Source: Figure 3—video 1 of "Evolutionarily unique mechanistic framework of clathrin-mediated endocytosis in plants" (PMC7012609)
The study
The authors use electron microscopy and live TIRF imaging of Arabidopsis thaliana to study how clathrin-coated vesicles form at the plasma membrane and are transported, and test whether the actin cytoskeleton has a role in this.

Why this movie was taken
It is part of the actin perturbation experiments. Epidermal cells of the hypocotyl (3-day-old, dark-grown seedlings) express ABD2-GFP, which labels actin filaments, and CLC2-mKO, a tagged clathrin light chain. In the paper, small CLC2 spots are endocytic foci at the plasma membrane and larger CLC2 bodies are early endosome/trans-Golgi network. TIRF shows only a shallow layer (about 100 nm) at the cell surface. Four greyscale panels, left to right: control (DMSO) actin, control clathrin, then actin and clathrin in a cell treated with jasplakinolide (Jasp, an actin filament-stabilising drug; 10 µM, 1.5 h). The drug was added before filming. The printed clock runs from 0.0 to 14.5 s. Scale bars 5 µm.

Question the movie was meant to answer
How do actin filaments and clathrin-labelled structures near the cell surface look and behave over time in the jasplakinolide-treated cell compared with the control?

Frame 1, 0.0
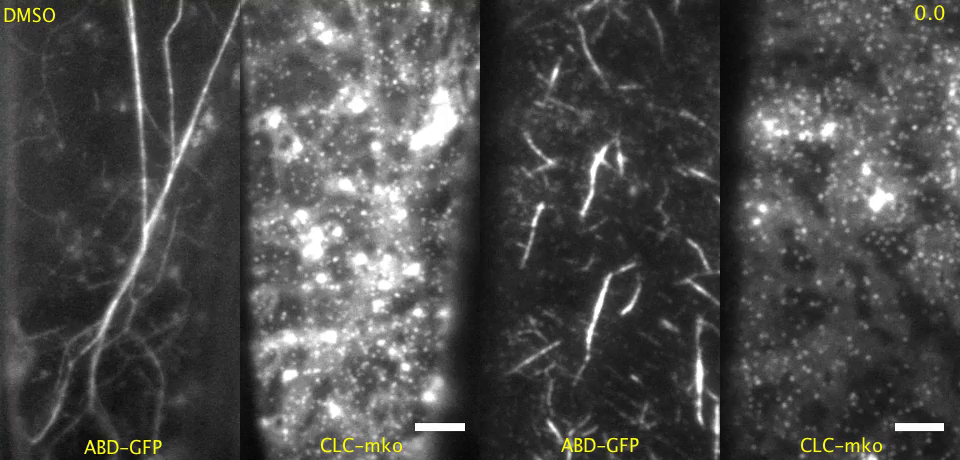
The cortex of an etiolated hypocotyl epidermal cell combines a plasma membrane, where clathrin coats bud vesicles inward, with a thin underlying layer of cytoplasm through which organelles travel. ABD2-GFP reports actin filaments, and CLC2-mKO reports clathrin both on endocytic foci and on the larger early endosome/trans-Golgi network bodies. In plant cells, myosins normally haul organelles along actin bundles. In yeast, actin also helps bend the membrane against turgor, so the question is whether plant endocytosis needs it too, or whether actin mainly serves traffic after budding. Jasplakinolide tests this by blocking filament turnover rather than removing actin.

At the start, the control cell has long, thick cables that converge and run along much of the imaged cortex, with finer filaments splaying from them. Its clathrin occupies many small membrane foci and numerous large bodies, some clustered. After 1.5 h of drug, actin is already reorganised into short, disconnected rods, probably stabilised and aggregated bundles. Endocytic foci remain abundant, so clathrin still assembles at the membrane, but large bodies are fewer and gathered in a few patches. That could reflect lost delivery along actin tracks, though cell-to-cell differences or imaging depth could contribute, and one frame cannot show whether anything moves.

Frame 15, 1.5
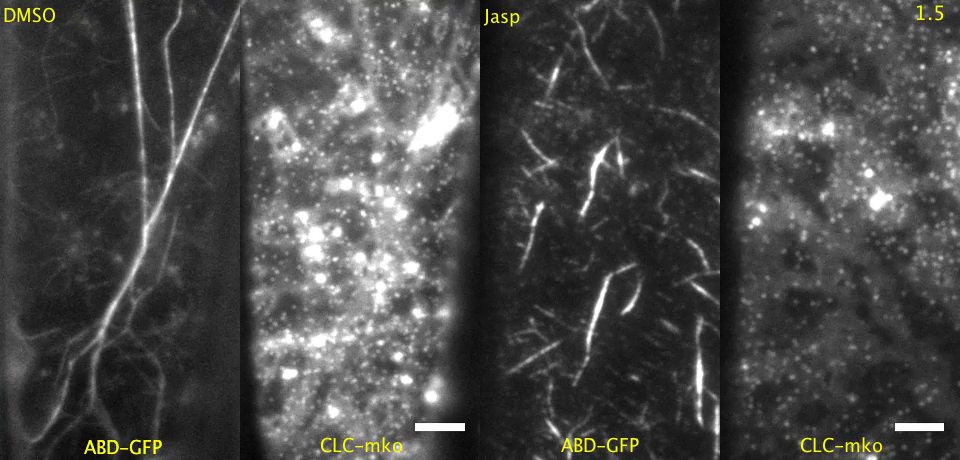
The control cell is already moving its larger clathrin-bearing compartments, while its thickest actin cables hold their course. Within 1.5 s the largest early endosome/trans-Golgi network cluster, near the cell's side, loses its upper lobe and draws out into a slanted, compact mass, and the chain of bodies mid-cell loosens. A lone body beside the straighter cable creeps about 1 µm along it, toward the point where the cables merge. Such quick, local shifts fit organelles pulled by myosin on actin or carried in streaming cytoplasm, although some may just be entering or leaving the shallow TIRF layer. Between the cell's opposite side and the cables, a thin filament, not detectable at 0.0, becomes traceable for about 7 µm by 1.0. That is faster than the 1.25 to just over 3 µm/s growth reported in this tissue (PMC13280191), so part of it probably slid into view or was bundled.

In the jasplakinolide cell the actin rods keep their shape and position, as expected if filaments are stabilised. The main clathrin clusters stay in their patches, but a nearby pair of bodies shifts slightly and the diffuse signal changes, so the cytoplasm is not frozen. Small foci persist in both cells; 1.5 s is too short to judge endocytic turnover.

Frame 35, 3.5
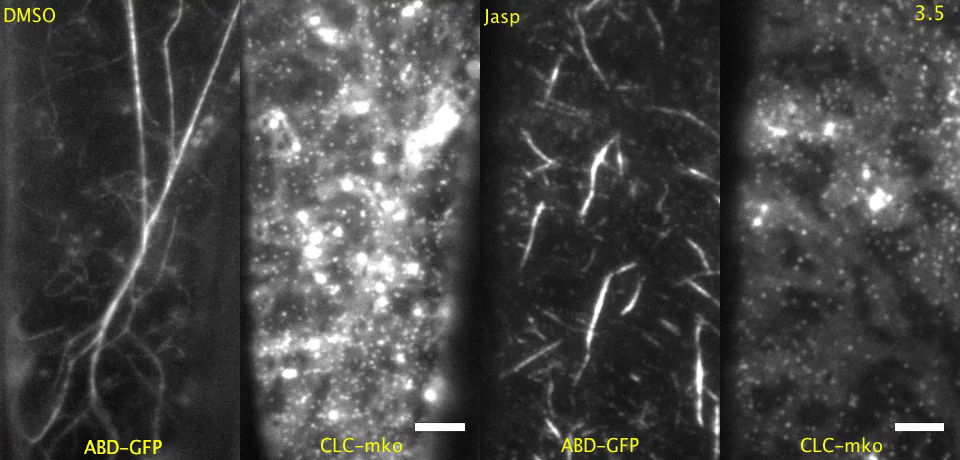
The control cell keeps remodelling its early endosome/trans-Golgi network clusters, but not all bodies move alike. The large cluster near the cell's side progressively pushes out a lobe from its lower end, and mid-cell bodies regroup into an arc bordering a darker, clathrin-poor area, possibly cytoplasm displaced by another organelle. A nearby group holds almost the same place, and the lone body beside the straighter cable pauses, so these compartments alternate between local transport and pausing rather than streaming together. The thick cables keep their course, while the thin filament extending from the cell's opposite side comes to meet the nearest cable by 3.0, making a continuous span of about 13 µm. Fine filaments thus change within seconds beside stable bundles, though a shift in depth could help reveal them.

In the jasplakinolide cell the actin rods stay put, and even a faint, wavy filament among them keeps its place and bends. That fits filaments locked against turnover rather than pieces drifting past. The main clathrin cluster stays in its patch while smaller neighbours and the diffuse signal rearrange over short distances, suggesting residual local motion without obvious long-range transport. Endocytic foci remain in both cells.

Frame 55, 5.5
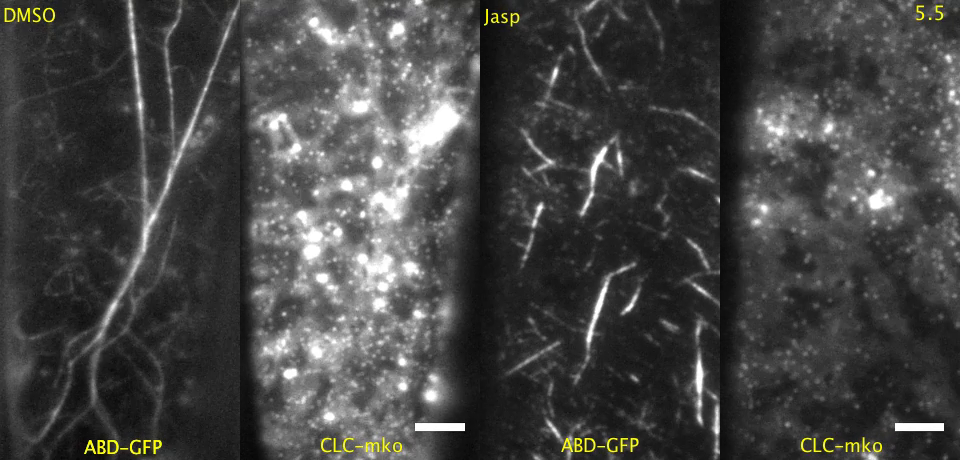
The control cell is now sending material from its largest early endosome/trans-Golgi network cluster along an actin track. The lobe at the cluster's lower end draws out into a strand, and a discrete body appears in it and advances a couple of micrometres in about a second. By 5.5 s a hazy trail links the cluster to the mid-cell bodies. This path closely follows the thick diagonal actin cable, strengthening the earlier idea of transport along bundles. The speed fits myosin-driven movement or the streaming it powers, though no motor is labelled. Other large bodies barely move, so engagement appears selective. Meanwhile, the thin filament bridging the cell's side and the nearest cable stays continuous, kinks, and gains a short hook beside it, so the fine network keeps changing shape while the cables hold.

In the jasplakinolide cell, no comparable strand forms: the rods, the main clathrin cluster and the pair of bodies near the cell edge all hold their places. Short, disconnected rods would probably offer no continuous route. Endocytic foci are still numerous in both cells, although in the treated cell fewer are now bright enough to resolve, as its clathrin signal dims.

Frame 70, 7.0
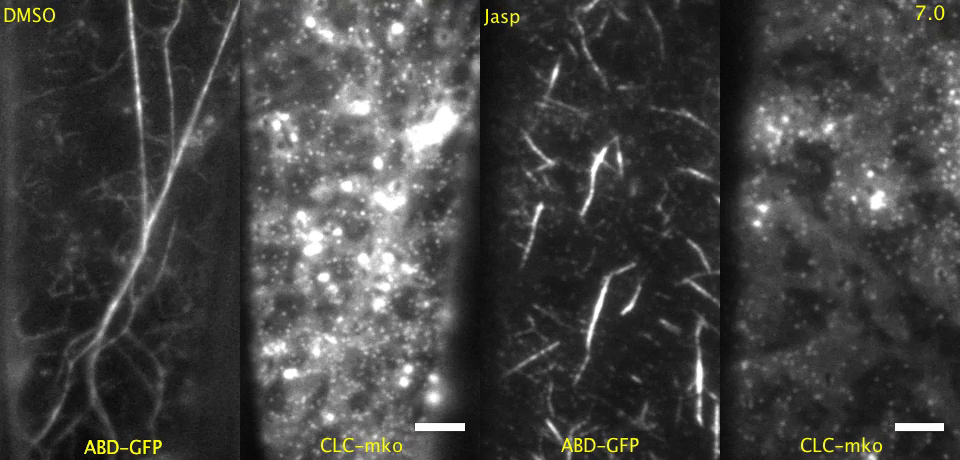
The control cell completes a short bout of transport. By about 6.0 s the clathrin-bearing strand beside the actin cable has broken up, and its source cluster has pulled back to a compact edge. The mid-cell early endosome/trans-Golgi network bodies at the far end then draw together into a V-shaped mass by 7.0 s. Material probably travelled along the cable and stalled there, although some may have left the TIRF layer. In a separate small group, one body moves about a micrometre toward its partners, while many others stay put. The thick cables hold while fine filaments between them rearrange.

In the jasplakinolide cell, little moves. Diffuse clathrin signal forms a diagonal band between dark gaps, a pattern that has kept its layout since the start while its edges shift slightly. Small foci still sit inside the gaps, so the plasma membrane is in view there. The gaps are probably places where cytoplasm is thin, perhaps because the vacuole or another unlabelled organelle presses close. The main cluster stays anchored and the rods barely move. Endocytic foci persist in both cells, but those in the treated cell keep fading; bleaching or a slight depth change could explain that without any loss of endocytosis.

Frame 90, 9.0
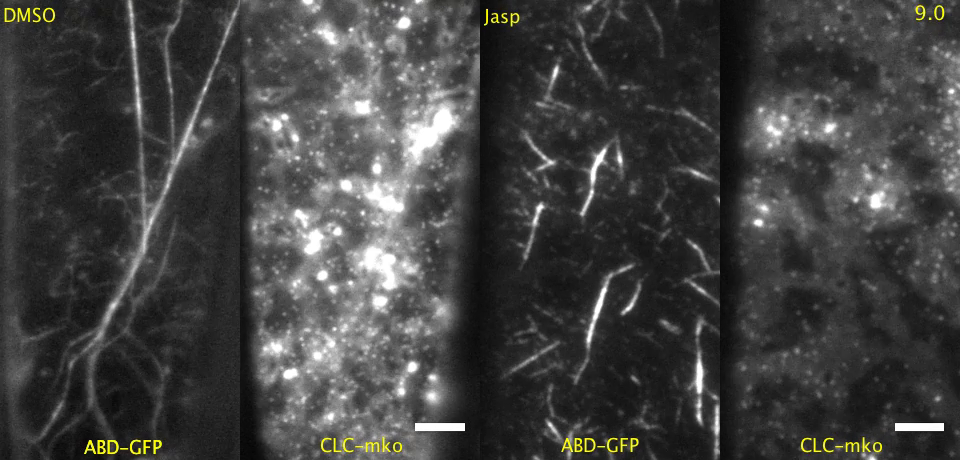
The control cell is gathering early endosome/trans-Golgi network bodies along its main actin bundle. Just beyond the point where two thick cables merge, several separate bodies crowd into one dense clump, mostly between 8.0 and 9.0. The V-shaped mass near that junction reshapes into a slanted bar, while the large cluster at the cell's side again extends its lower end toward it. Because both gatherings overlie or border the cable, the bundle probably serves as a place to collect or pause as well as a track; compartments may be touching without fusing. The thin bridging filament now breaks: a gap of about 2 µm opens in its middle by 7.5 and widens to about 3 µm by 9.0. This fits severing, which in other dark-grown hypocotyl cells ends most single filaments (PMC13280191), though part may have left the TIRF layer.

In the jasplakinolide cell, the rods show no such breakage and stay put. The main clathrin cluster also holds, but a body just beside it dims steadily after 8.0 without travelling, probably leaving the TIRF layer. The diffuse band and gaps keep their layout. Foci remain in both cells, but clearly fewer are resolved in the treated one than at the start, so endocytic activity cannot be read from their number.

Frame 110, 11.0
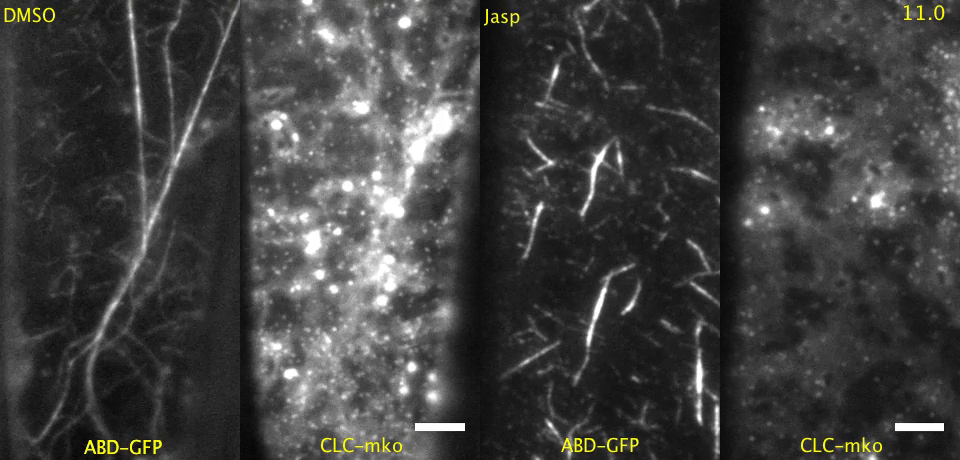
The control cell now disperses what it had just gathered. The dense clump of early endosome/trans-Golgi network bodies beyond the cable junction loosens into smaller units, suggesting they were mostly crowded together rather than fused, although some may have left the TIRF layer. The large cluster at the cell's side again draws a tapering strand toward the junction, mainly after 10.0, so this route is used repeatedly. Where the bundle splays, a smaller body runs about 3.5 µm in 1.5 s along one branch, then smears and dims at 11.0. At roughly 2.4 µm/s, this fits myosin-driven transport or streaming. The lone body beside the straighter cable resumes its creep toward the junction. Another body leaves its neighbour and moves sideways, away from the thick cables, so fine filaments or cytoplasmic flow probably carry cargo too.

In the jasplakinolide cell, the rods and main cluster remain in place. One of the pair of bodies near the cell edge slides about 1 µm away from its partner between 9.0 and 10.0 and then stops, dimming slightly by 11.0. Limited movement thus survives the drug, but no large body makes a comparable run. Endocytic foci are still found in both cells, with continuing loss of detectable ones in the treated cell.

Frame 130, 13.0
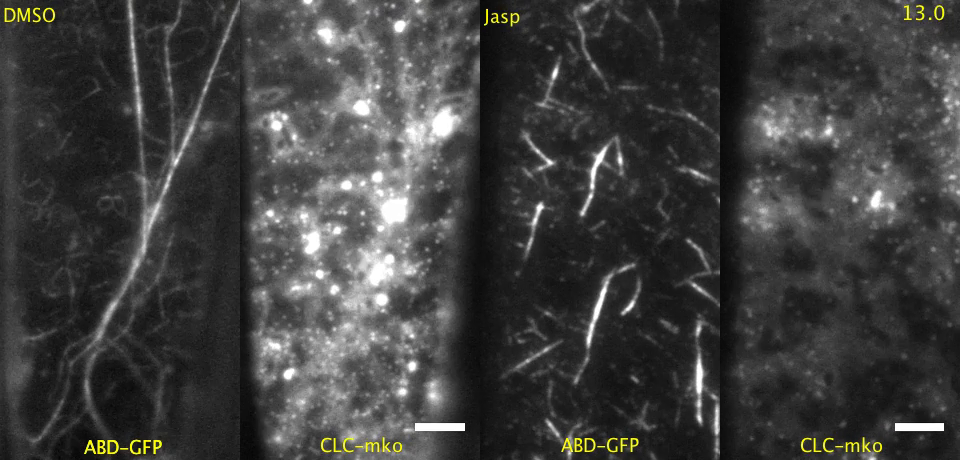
The control cell now carries a large cargo from one early endosome/trans-Golgi network cluster to another. The strand seen earlier breaks by 11.5, its tip drawing in toward the mid-cell mass, and the cluster's lower lobe detaches as a compact body. That body advances about 4 µm in 1.5 s along the line of the thick actin cable, touches the mass at the junction by 12.5 and packs into it by 13.0. At 2–3 µm/s, this is probably myosin-driven transport or streaming, the clearest support yet for the cable as a track. Whether the membranes fuse is unresolved. On the splayed branch, a body brightens again at 11.5 and smaller spots then appear ever nearer the branch's end, probably the runner seen before, still travelling. The loosened clump beyond the junction condenses again. Beside the steady cables, fine filaments curl into small loops, perhaps around organelles.

In the jasplakinolide cell, the body that had slid toward the cell edge fades to a faint spot by about 11.5 to 12.0, its partner dims from 12.0, and another in the upper patch dims; all probably left the TIRF layer. The rods and main cluster stay. Foci are still present in both cells but sparse and faint in the treated one.

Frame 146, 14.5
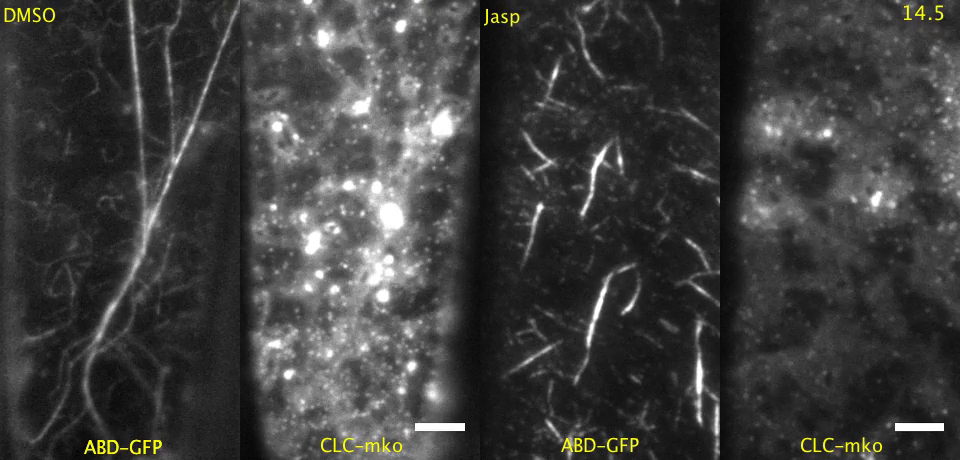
The control cell pauses after its delivery: the junction mass that received the travelling body rounds into a compact oval and stays on the cable, and no further large cargo leaves the side cluster, though a hazy strand still links the two. The rounding fits tight packing or fusion, which TIRF cannot separate. The lone body beside the straighter cable creeps almost another micrometre toward that mass. Farther along the bundle, the clump loosens again into distinct bodies, mostly after 13.5, so crowding there is reversible. Beside another mid-cell group, small bodies come to outline a dark centre, perhaps around an organelle. Fine filaments keep rearranging beside the steady cables.

In the jasplakinolide cell, the rods and main cluster hold, and a body near the cell edge brightens briefly at 13.5 and fades again, probably bobbing in depth. Over the whole movie this cell shows only short moves, of about 1 µm, and no long run of large bodies, consistent with a role for continuous, dynamic actin in post-endocytic traffic. Its detectable foci have fallen to about half or fewer of those at the start, against a small drop in the control. Since its rods stay sharp but its clathrin signal dims, bleaching or a small depth change is a likelier cause than failing endocytosis, which this movie cannot test.

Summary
In these hypocotyl cells, clathrin assembles at small membrane foci and also marks larger early endosome/trans-Golgi network bodies moving through the thin cortical cytoplasm. In the control, thick actin cables stay in place while fine filaments turn over: one spans about 13 µm from the cell's side to a cable by 3.0 and breaks in the middle by 7.5. The large bodies alternate between pausing and running. The side cluster extends a strand along the diagonal cable by 5.5 s, and mid-cell bodies gather by 7.0. A clump beyond the cable junction condenses by 9.0 and loosens by 11.0. A body then detaches from the side cluster, travels about 4 µm at 2–3 µm/s and joins the junction mass by 13.0. Another runs along a splayed branch from 9.5. Myosin-driven transport or streaming probably powers this.

In the jasplakinolide cell, actin is already short, disconnected rods at 0.0, and these barely move. The main clathrin cluster holds its place. One body slides about 1 µm and several fade, without a long run. Endocytic foci are abundant at first, but fewer and fewer can be resolved.

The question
The movie answers partly. Actin differs clearly throughout: continuous cables with a changing fine network in the control, nearly static rods after jasplakinolide (0.0 against 14.5). Large clathrin bodies make directed runs in the control (4.0–5.0, 9.5–11.0, 11.0–12.5) but mainly stay or fade in the treated cell, consistent with actin supporting their transport. Small foci occur in both, so clathrin can be present at the membrane with actin disrupted. Their lifetimes and productivity are not resolved here. Detectable foci fall to about half or fewer in the treated cell by 14.5, against a smaller drop in the control, while its clathrin signal dims and its rods stay sharp, so bleaching or depth is the likelier cause. In the study's latrunculin B movie, a cell without filaments keeps most of its foci over a similar time, which argues against a general need for actin; later work describes plant endocytosis as actin-independent (PMC8691179). One cell per condition, with drug added beforehand, cannot establish cause.

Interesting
1. In the control, bodies repeatedly gather near the cable junction (7.0, 9.0, 13.0), and a lone body creeps about 4 µm toward it beside the other cable over the movie, in stops and starts. The junction may slow or trap cargo where tracks meet. Confidence is moderate that gathering is real, low on mechanism. Mapping pauses against junctions in many cells, with and without myosin mutants, would test it.

2. In the treated cell, diffuse clathrin signal keeps nearly the same pattern of bands and dark gaps throughout, with foci visible inside the gaps. Stalled streaming may leave thick and thin cytoplasm in fixed places, with the vacuole close beneath the gaps. Confidence is moderate that the pattern is stable, low on its cause. Imaging a cytosolic marker and the tonoplast, with and without a myosin inhibitor, would test it.

3. One upper control group keeps bodies around a dark centre from 0.0 to 14.5 while others travel. They may be tethered to an unlabelled organelle, and fine actin loops elsewhere could similarly enclose one. Confidence is low. Plastid, mitochondrial and Golgi markers, followed by correlative electron microscopy, would identify it.

